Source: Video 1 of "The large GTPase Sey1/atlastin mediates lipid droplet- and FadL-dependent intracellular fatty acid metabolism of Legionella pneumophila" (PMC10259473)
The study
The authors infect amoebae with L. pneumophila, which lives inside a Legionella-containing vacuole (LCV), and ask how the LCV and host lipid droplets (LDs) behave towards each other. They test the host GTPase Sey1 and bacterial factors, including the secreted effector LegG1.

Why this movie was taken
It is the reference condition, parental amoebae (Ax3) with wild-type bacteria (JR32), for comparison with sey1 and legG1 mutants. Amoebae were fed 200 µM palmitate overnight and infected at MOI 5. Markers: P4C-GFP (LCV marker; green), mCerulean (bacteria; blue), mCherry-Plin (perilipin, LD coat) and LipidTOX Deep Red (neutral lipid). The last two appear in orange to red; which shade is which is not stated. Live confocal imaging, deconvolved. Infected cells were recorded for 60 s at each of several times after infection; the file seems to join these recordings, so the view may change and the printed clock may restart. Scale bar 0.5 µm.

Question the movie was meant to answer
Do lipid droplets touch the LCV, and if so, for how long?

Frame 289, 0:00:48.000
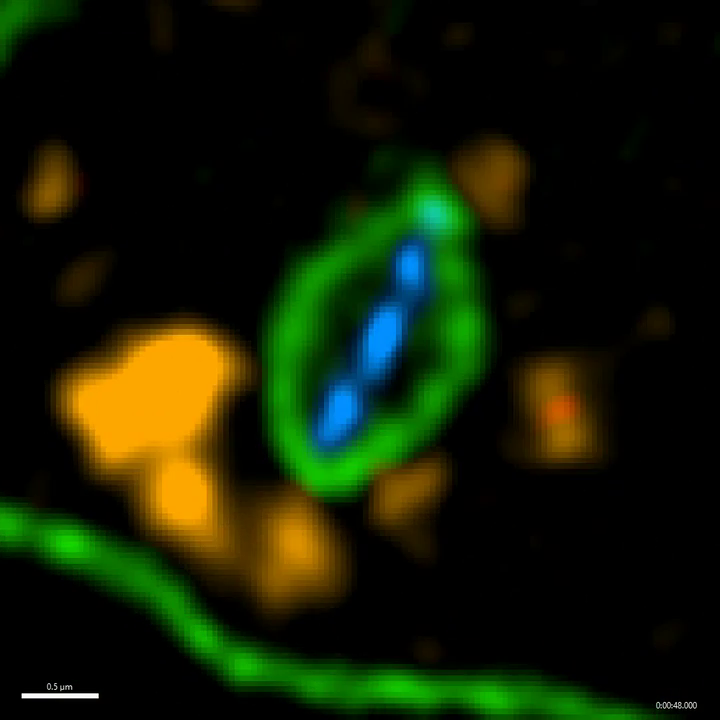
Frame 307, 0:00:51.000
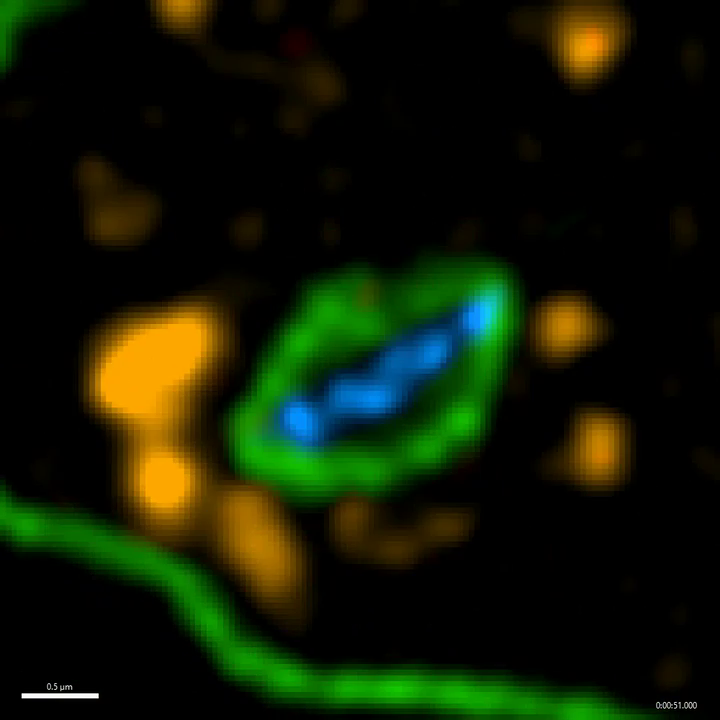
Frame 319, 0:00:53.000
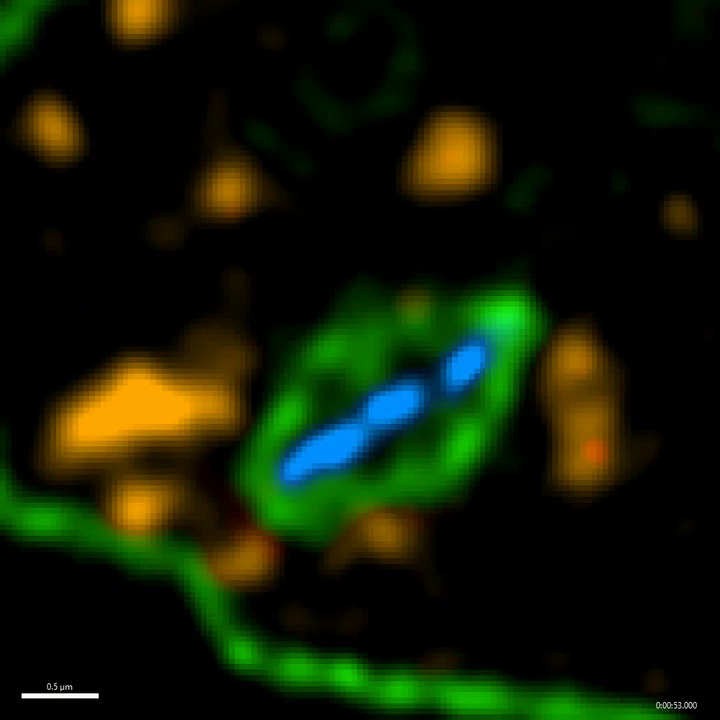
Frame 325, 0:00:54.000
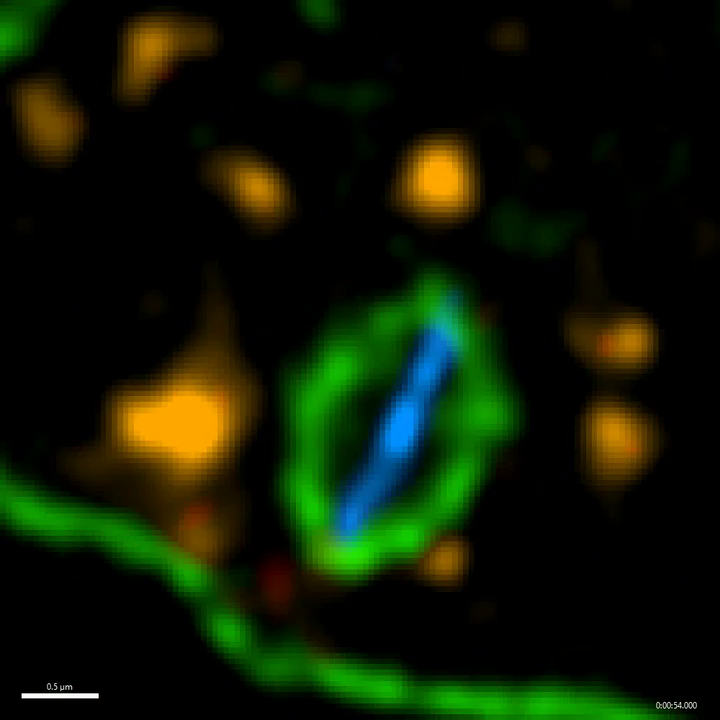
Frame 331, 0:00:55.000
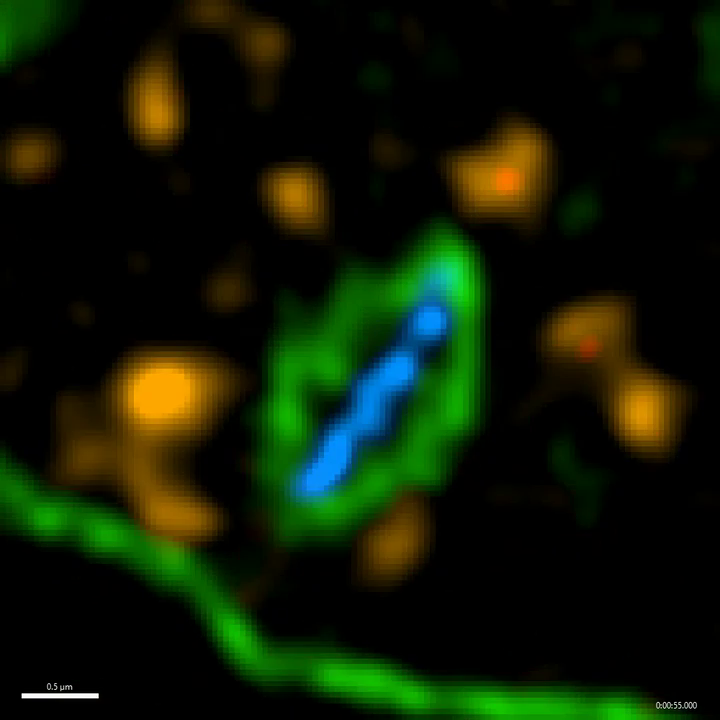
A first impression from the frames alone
A small droplet-marker spot lies within the P4C boundary on the flank away from the main droplet field. Seen: at 51 s and again at 53 s a small, dim droplet signal overlaps an irregular, notched part of the P4C contour. It is far from the cluster and from the droplets at the cell-edge pole, so spill-over from those is unlikely. My earlier notes missed it. Fainter droplet/P4C overlap occurs elsewhere on the LCV at 27, 38 and 54 s. Inference: a small droplet could be indenting the vacuole membrane, embedded in it, or on its way across it. A droplet just above or below the plane, projected onto a tilted membrane, would look the same. I see no clear droplet free in the lumen.

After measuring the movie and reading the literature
Small lipid droplet overlaps the vacuole's outer wall
A tiny, dim fat-droplet signal overlaps the wall of the Legionella vacuole in a few one-second images, but in all three its centre lies on the wall's outer side, so it looks more like a neighbouring droplet than one passing through, although shallow embedding cannot be excluded.

Lipid droplets crowd around the Legionella vacuole. The question is whether a small one at 51-53 s lies in its membrane, or is passing through, on the side away from the main cluster. No z-stack or raw channel is available, so the decisive test cannot be run.

The signal is real. The movie has 57 different images, one per second. In both named images a compact droplet-dye peak stands several residual SD above its surroundings. A similar spot occurs at 50 s. At 52 s there is only a faint streak outside the wall, and at 54 s nothing at that place. The bacterium turned 33 degrees between 50 and 51 s, so one persistent droplet is not shown.

The position argues against entry. In 3 of 3 images the spot's centre lies outside the ridge of the P4C wall, by 0.10-0.17 µm on the line through it. I checked this measure on cases that can be seen: it puts luminal signals in Videos 2 and 4 40-70 px inside the ridge, and it puts 45 of 45 droplets measured in this movie outside. There is no clear gap in P4C at the spot, and the merged colours do not show whether the perilipin coat is kept.

Some measurements go the other way. None of 26 bright droplets in this movie lies as close to the ridge as the candidates; 6 of 19 dim spots do. A smaller droplet can touch more closely, but shallow embedding or projection would give the same result. At 51 s the flanking wall is so irregular that its ridge estimates spread over 52 px. At 27 and 54 s the spots coincide with the ridge on the line through them. Dim spots are commoner inside than around the vacuole in Videos 2 and 3, the reverse of the main movie and Video 4.

Such overlaps are common: all three mutant movies have them. Droplets also appear over the caps of out-of-focus vacuoles, so projection is a demonstrated hazard.

The paper already covers the biology: live contacts and their durations, tomograms in which droplets appear to integrate into the membrane, and luminal droplets without perilipin. Fig. 5 adds contacts in vitro.

What is seen is a dim droplet signal on the outer shoulder of the wall in three single images from one cell. Cause is untested. I put outer contact or projection at 75%, shallow embedding at 20%, crossing at 2% and artefact at 3%. The first reader was right about the overlap and about projection as an alternative; crossing is not supported.

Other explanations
1. Shallow indentation or embedding in the membrane, about 20%. For: closer to the ridge than bright droplets; the paper's cryo-tomograms and text. Against: outer side in 3 of 3 images, no clear P4C gap, not held for consecutive seconds.
2. Crossing into the lumen, about 2%. For: the paper reports luminal droplets in fixed and in vitro samples. Against: 0 of 3 images with the centre on the luminal side of the ridge; no inward path.
3. Codec, bleed-through or deconvolution residue, about 3%. For: green areas carry a red lattice of about 10-20 levels. Against: compact peak, several residual SD above it. Raw data are not available to exclude a deconvolution effect.

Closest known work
Nearest: PMC10259473 (opened; source paper): same system; contact, apparent integration into the membrane and luminal droplets without perilipin. Left as new: only one very small spot at the wall away from the cluster, in a live movie.
PMC9757750 (opened): Legionella LegA15, droplets gather around LCVs in macrophages; no crossing in the passages read.
PMC4591358 (opened): Chlamydia; cites droplet translocation confirmed in living cells, and warns of fixation-induced entry.
PMC5245797 (opened): M. marinum in Dictyostelium; droplets move to the vacuole and exposed bacteria.
PMC4409204 (abstract only): droplets enter the chlamydial inclusion.

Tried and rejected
- Coat state (Plin or LipidTOX) from colour: unreadable. Free dim droplets have median green/red excess 0.66; the spot gave about -0.3 and +0.3. The overlay may not add colours: a Video 4 droplet over P4C has 0.66 despite P4C 79 around it, but one in Video 3 has 0.93.
- Depth in a colour-subtracted mask: rejected, since subtraction can create a notch.
- Genotype comparison: rejected (failed masks, varying focus, one movie each).
- The main-movie density comparison as support: dropped, since Videos 2 and 3 go the other way.
- First density script failed, redone.

